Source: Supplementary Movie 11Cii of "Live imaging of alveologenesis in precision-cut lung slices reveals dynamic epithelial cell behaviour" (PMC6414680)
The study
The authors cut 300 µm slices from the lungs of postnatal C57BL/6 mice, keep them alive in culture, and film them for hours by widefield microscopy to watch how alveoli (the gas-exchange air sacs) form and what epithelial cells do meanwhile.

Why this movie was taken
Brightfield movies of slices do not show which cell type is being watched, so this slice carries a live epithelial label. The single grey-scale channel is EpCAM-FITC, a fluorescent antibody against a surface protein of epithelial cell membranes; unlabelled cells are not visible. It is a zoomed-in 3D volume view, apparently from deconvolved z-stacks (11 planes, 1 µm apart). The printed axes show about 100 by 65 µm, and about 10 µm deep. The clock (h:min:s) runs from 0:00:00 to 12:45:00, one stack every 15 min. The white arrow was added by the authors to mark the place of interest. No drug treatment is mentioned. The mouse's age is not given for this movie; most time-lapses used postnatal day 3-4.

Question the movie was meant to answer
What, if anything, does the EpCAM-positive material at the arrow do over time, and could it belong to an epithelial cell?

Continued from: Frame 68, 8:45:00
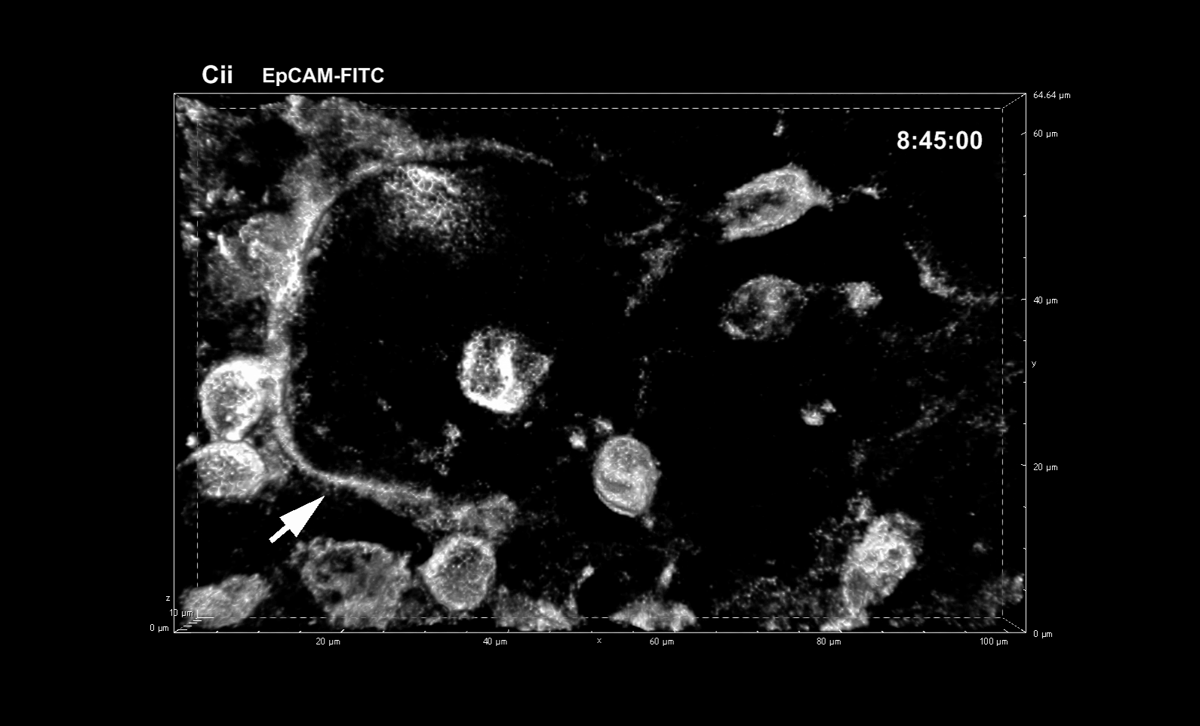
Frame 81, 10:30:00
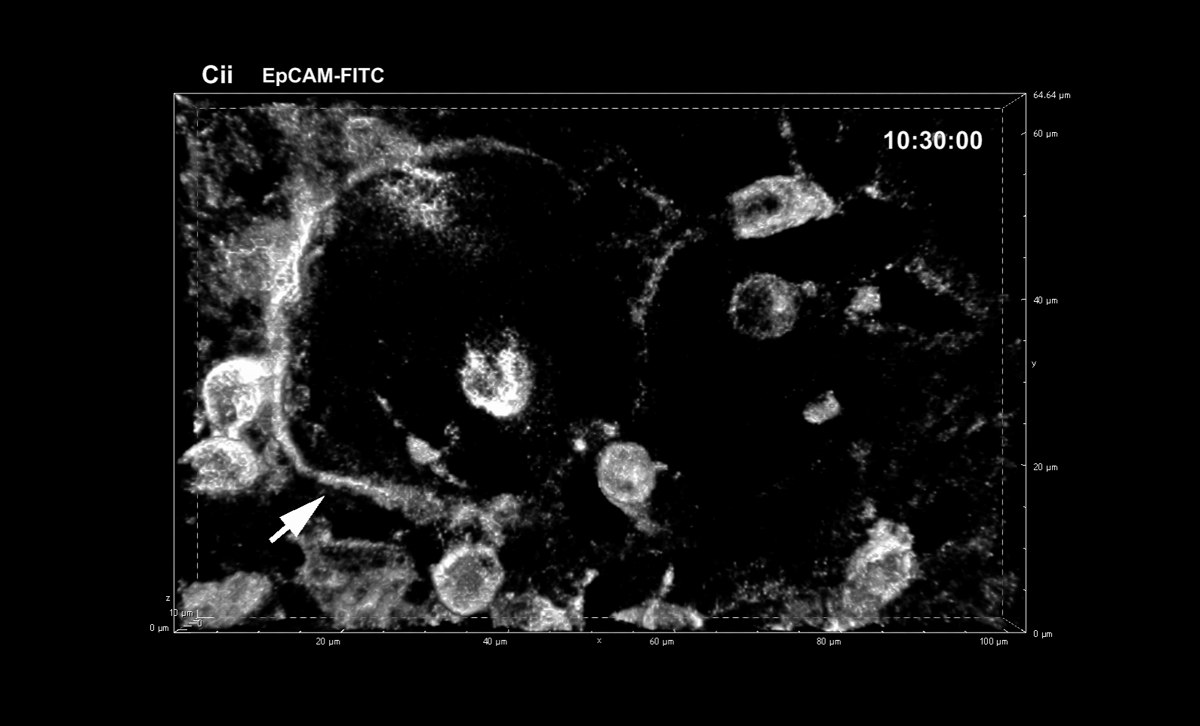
The strand at the arrow behaves as stable lining: it holds its smooth curve from wall to lower cluster and sends nothing out. The ring-like cell below stays joined to the membranes at its flared end, but more narrowly: by 9:30 a dark window about 2 µm wide opens between them, leaving contact mainly along one side. The junction may be thinning, or a curved sheet may be seen at another level.

The main change is inside the dark space, where a labelled spindle assembles among faint specks that have lain there since about 5:00. Specks align at 9:15, form an oblique streak by 9:30, and condense by 10:00 into a body a few microns wide. With its lower tail and a thin upper end, joined to it only by specks, it spans about 14 µm. It appears in place rather than crawling in or growing from the strand. It could be a slender cell or cell fragment gathering its membrane, but a thin fold rising into the imaged depth is at least as likely. Across the space, faint membrane links into a longer curve, which also suggests more lining coming into view.

The large lower cell flattens its top by 10:00, then shows a short projection toward the arrow only at 10:30, possibly a new protrusion.

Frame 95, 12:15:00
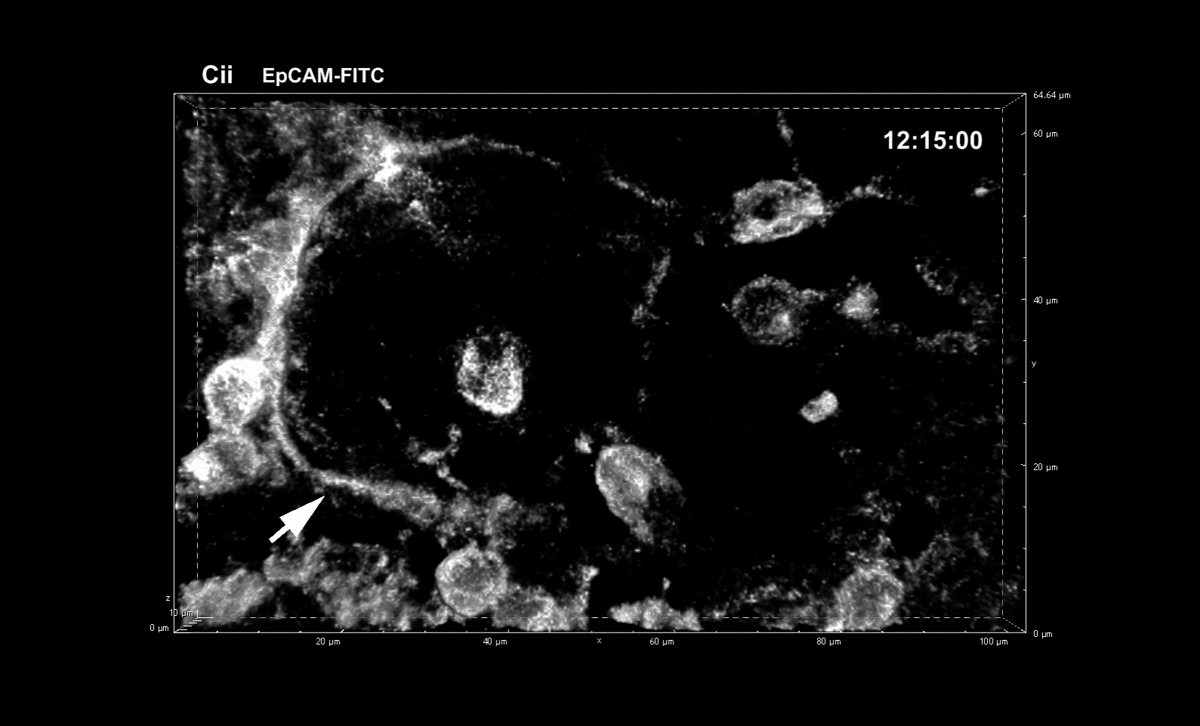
The strand at the arrow still behaves as anchored lining: its curve, path and flared end hold, and nothing grows out from it. Nearby, the spindle in the dark space comes apart where it lay. Its body shrinks from 11:00, the specks linking it to its thin upper end fade, and by 12:15 mostly thin, branched scraps remain. It neither crawls away nor joins the strand, so a whole cell gathering its membrane now looks less likely than a fold passing through the imaged depth or a disintegrating fragment.

The large lower cell changes most. It loses the projection seen at 10:30, bulges a hollow lobe from the same upper corner at 11:15, and by 11:30 that lobe meets the neighbouring cell of the lower cluster, with a short spike toward the arrow. The bridge remains at 12:15 while the cell's flat top breaks up and its body turns patchy. It could be making a new contact with its neighbour, but a deeper part of both cells coming into view would look similar.

The oval cell beyond the strand's end broadens its narrow tail from about 11:15, becoming a slanted teardrop by 12:15, perhaps by spreading along a surface. The lower cell beside the bend loses its ring outline from 12:00 as a bright patch appears on its far side. Sinking, tilting or membrane breakdown could explain that.

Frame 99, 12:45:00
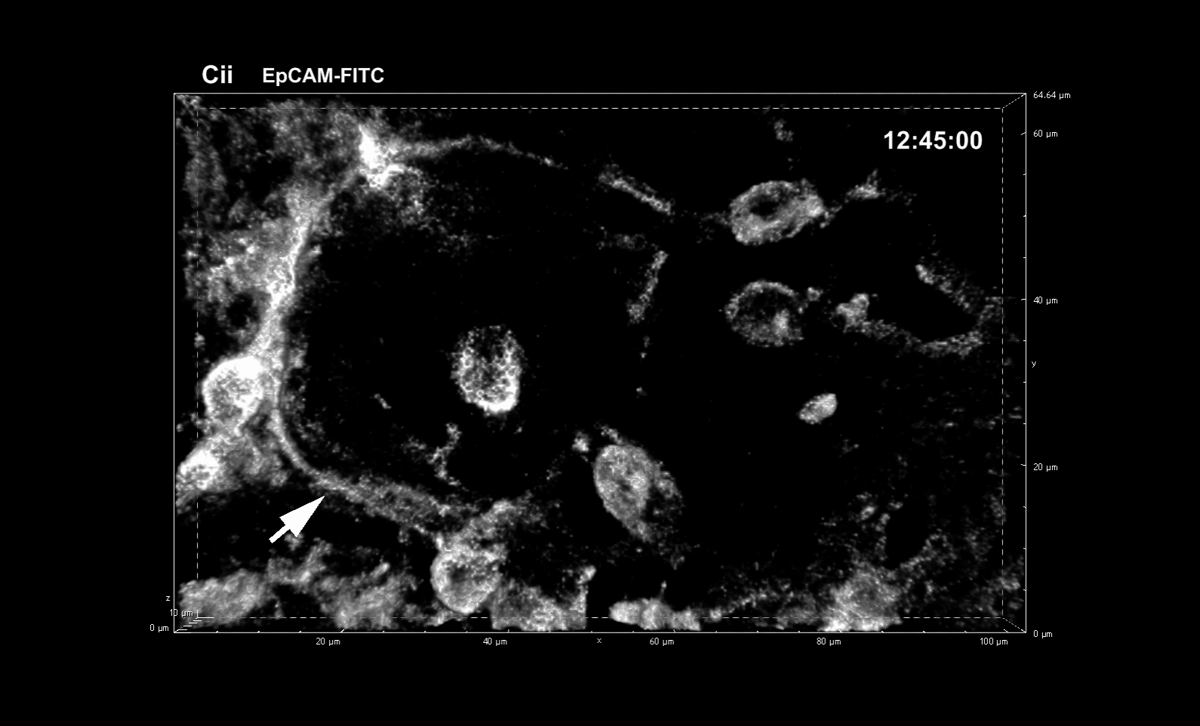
The strand at the arrow ends the movie as anchored lining, with its bend fixed and no new outgrowth. Between 12:30 and 12:45 its outer part broadens into a band with two faint edges. The round cell below loses its closed top and merges with the flared end, so membrane runs unbroken from wall to cell. That cell could be spreading onto the strand, but in the same step wall segments across the space sharpen, a curved membrane at the far side becomes nearly continuous, and a distant ring-like cell blurs. A shift in depth, turning more of a thin sheet into view, probably explains much of this.

The teardrop cell regains a clearer oval outline, so my suggestion that it was spreading looks less secure. The spindle's scraps keep thinning.

Over nearly 13 hours, EpCAM and the lasting link between wall and compact cells favour an epithelial, perhaps type I-like, sheet over a growing protrusion, but neither proves cell type.

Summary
In newborn lung, distal airspaces are lined by compact type II cells and very thin type I cells while alveoli form, in the standard view by rising septa. Here EpCAM antibody shows only epithelial surfaces, so septal cores and capillaries stay dark. At 0:00 a short, faint strand ended about 12 µm past the arrow in a dark space. By 0:30 it reached about 14 µm farther, in one step, and from 1:30 it ran continuously from the wall. It became a double contour (3:00–4:00), then a single band. Thin links to the lower cells came and went at 3:15 and 4:45–5:00. The outer end flared from 6:15 and met the lower cells again at 7:30; that contact then lasted, dimming at 8:45 and narrowing around a dark window from 9:30. The bend shifted little after that. Several compact cells changed from angular to rounder outlines. Some cells brightened while others dimmed, so many changes probably combine cell-surface remodelling with tissue tilting through the 10 µm imaged depth.

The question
This movie answers partly. The labelled membrane at the arrow becomes more complete, changes thickness, and links the wall to a compact cell, as the frames at 0:00, 2:45, 6:30 and 12:45 show. It does not steadily grow out or retract. Its one large advance, at 0:15–0:30, would need about 0.9 µm per minute. A rapidly extending epithelial cell could do that, but the cell beyond the tip came into view over the same half hour, so exposure of an existing sheet is at least as likely. A spreading contact between 6:15 and 7:30 also remains possible. EpCAM labelling and continuity with the wall support an epithelial identity. The thin, curved course fits a type I-like cell or sheet seen edge-on, and the faint early label fits the lower EpCAM of mouse type I cells (PMC5545863). In slices from 5-day-old mice, labelled type I cells barely moved over 48 hours (PMC11949025), which agrees with the stable later strand. Without a type I marker, a negative control for antibody binding, or a deeper stack, neither cell type nor active movement is proven.

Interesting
1. A compact cell lies against the strand just above its bend from about 4:00 to the end, with a second cell close by. They could be type II cells neighbouring a type I-like lining, or cells becoming type I; flattening took about 42 hours in other slices (PMC11949025), so this movie is too short to follow it. Confidence is moderate for the contact and low for identity. Staining the same slice for pro-SPC and podoplanin or AQP5, or lineage tracing, would test this.

2. Several angular cells become rounder. The oval cell beyond the strand does so at constant outlined area (6:45–7:30), which favours real rounding; the box-shaped cell across the space also shrinks (6:30 versus 12:45), so depth is harder to exclude. They may lose tension or adhesion in culture, or respond to the antibody. Confidence is low to moderate. A genetic membrane reporter, deeper stacks, a viability dye and myosin inhibition could separate these.

3. A spindle assembled among older specks in the dark space by 10:00 and was reduced to scraps by 12:15. It could be shed membrane, a disintegrating fragment or a passing fold. Confidence is low. Faster, deeper imaging with nuclear and annexin V labels would distinguish them.

